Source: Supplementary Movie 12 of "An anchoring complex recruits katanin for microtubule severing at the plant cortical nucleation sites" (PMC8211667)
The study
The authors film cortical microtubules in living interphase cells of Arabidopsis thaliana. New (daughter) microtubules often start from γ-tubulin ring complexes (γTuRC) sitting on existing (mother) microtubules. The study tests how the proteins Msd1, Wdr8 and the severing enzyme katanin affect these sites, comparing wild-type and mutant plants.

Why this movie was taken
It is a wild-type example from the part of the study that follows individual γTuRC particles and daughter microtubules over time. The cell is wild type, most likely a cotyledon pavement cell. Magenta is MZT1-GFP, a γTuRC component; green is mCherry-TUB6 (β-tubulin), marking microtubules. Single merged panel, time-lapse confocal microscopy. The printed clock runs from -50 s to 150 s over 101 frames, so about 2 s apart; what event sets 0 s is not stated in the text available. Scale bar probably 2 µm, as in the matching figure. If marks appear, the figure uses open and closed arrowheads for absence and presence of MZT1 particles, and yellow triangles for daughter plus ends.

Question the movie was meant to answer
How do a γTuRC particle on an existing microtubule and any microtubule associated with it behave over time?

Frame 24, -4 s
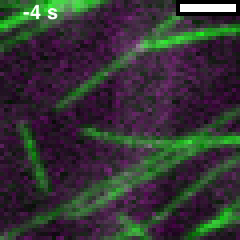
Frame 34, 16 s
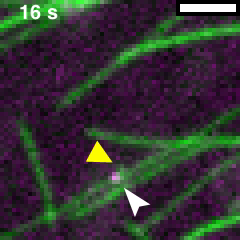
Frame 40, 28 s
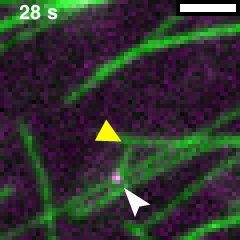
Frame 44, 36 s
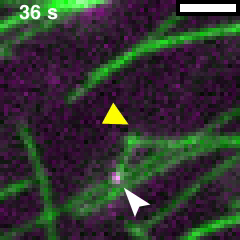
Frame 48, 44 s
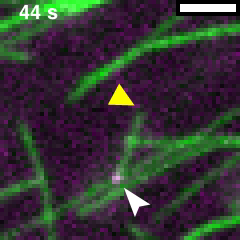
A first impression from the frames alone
Both long-lived γTuRCs are lost as another growing microtubule reaches their branch point. At the earlier site, stronger tubulin signal reaches the particle at about -8 s, and MZT1 is near background by 0 s. At the tracked site, the incoming tip reaches the base at about 100 s, and MZT1 is not distinct at 102 s. The daughters had opposite fates (one survived, one had gone), so arrival of a third polymer is a feature the two losses share. An arriving end or newly zippered lattice could compete for the docking surface, strain the branch or create a crossover for katanin. Two cases may be coincidence, and the tracked daughter's collapse is a confounder.

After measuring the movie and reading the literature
Nucleator loss near arriving microtubules: cause not shown
In one plant cell, two microtubule-nucleating particles vanished within seconds of another microtubule tip reaching them, but only one of the two fits arrival coming first, the other is the published daughter-shrinkage event, and a particle in a sister movie survived an arrival for about 50 seconds.

The test that would settle this, many γTuRC losses compared with time-shifted tip arrivals, could not be run: I could score only three wild-type MZT1 losses. Cause is untested here.

γTuRC particles on plant cortical microtubules start daughters and then leave, when the daughter is released or shrinks away. The first reader saw both particles in this movie go dark as a third microtubule reached them. Both losses do lie within about 5 s of an arrival (2 of 2), but only one fits arrival first or together.

At the earlier site MZT1 was steady to -8 s and at background by 0 s, with a flicker at 4-6 s. A tip growing at about 4.2 µm/min along the daughter reached it between -4 and +3 s. That coincidence is real within the resolution.

At the tracked site the daughter's stub was gone at 100 s and MZT1 dropped between 100 and 102 s. At 100 s the tip was about 0.4 µm short; tubulin rose at the site at 104-106 s. One line fit puts arrival at 104.6 s, another, from uneven earlier growth, at 97 s, and the authors' walking average blurs such order. A sufficient cause is visible: this is their published example of complete shrinkage, Fig. 2e.

Of three growing-tip arrivals at wild-type MZT1 particles, one was survived. In Movie 11 a tip passed at about 49 s, MZT1 stayed until 98 s, and the next tip came about 15 s after loss. Back in Movie 12, MZT1 reappeared at the earlier site at 58-66 s beside the new polymer, so added lattice does not bar docking. Movie 1, with Msd1a as a proxy, is mixed: an end reached the particle at about 30 s without loss, but loss at about 120 s coincided with renewed growth past it. That also allows the reverse order, where loss lets a tip pass.

Against my reading, two of three wild-type losses near an arrival is more than the roughly 8-10% per loss within 4 s, or a fifth within 10 s, that rough passage counts predict. The feature was picked after the fact, however, and one loss has its own cause. I infer that the earlier loss was ordinary release, the commoner wild-type route (67.5%); overlap hides it.

No paper found reports loss on arrival; the nearest opened are the source and a katanin review. What remains is one suggestive event, an antiparallel tip running down a daughter.

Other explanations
1. Arriving end displaces γTuRC or takes its docking surface (about 4%). For: 2 of 3 losses near an arrival, tight at A. Against: 1 of 3 arrivals survived about 50 s; re-docking at A; at T MZT1 falls with the tip about 0.4 µm away.

2. Arrival strains the branch or draws katanin and hastens release (about 8%, A only). For: timing at A; katanin cuts crossovers. Against: no katanin seen; contact at A is antiparallel bundling, and bundles are called poor katanin substrates; in Fig. 6f crossing at 16 s was cut only at 44 s.

3. Reverse order: loss of the complex lets a waiting tip pass (about 8%). For: at T the fitted speed is 2.9 µm/min before and 4.1 after loss; in Movie 1 growth past the site resumes at about 120 s as Msd1a goes. Against: in Movie 11 a tip passes with the complex present; no stall at A.

4. Artefact (about 5%): walking average aligns events, or bright tubulin hides MZT1. Masking is unlikely, since MZT1 is seen over bright tubulin at T, in Movie 11 and at A at 58-66 s.

For T alone, loss after daughter shrinkage is over 90% likely (the paper's category).

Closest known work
Nearest: PMC8211667 (source; passages and Fig. 2 opened). Same: γTuRC is lost by daughter release or complete shrinkage, and T is its published example. Differs: it does not analyse other ends arriving. 

PMC10095862 (review, passages opened). Same: katanin at crossovers and at nucleation sites; γ-tubulin complexes stay in katanin mutants. Differs: no link between an arriving end and γTuRC loss.

What is left as new: one coincidence at site A, cause untested. PMC13550708, PMC10095967 and PMC3212562 were seen in search results only, not opened. Six searches gave no report of loss on arrival. Nakamura 2010 and Wang 2018 were met only as citations, not read.

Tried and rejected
Not run: losses aligned to arrivals against time-shifted arrivals (too few events); katanin at the site (no such channel); mutant comparison (Movies 21-23 gave no scorable arrivals, partly because arrowheads overlap the sites). First Movie 11 site, the Movie 22 kymograph in a check and the Movie 1 intensity trace in a check landed on overlaid arrowheads and were discarded; Movie 11 was redone on the particle, and Movie 1 presence is taken from frames and kymograph. The 97 s fit at T is reported, not dropped. An earlier Movie 11 particle lost at about -28 s was not counted, as its nucleation history was not established.

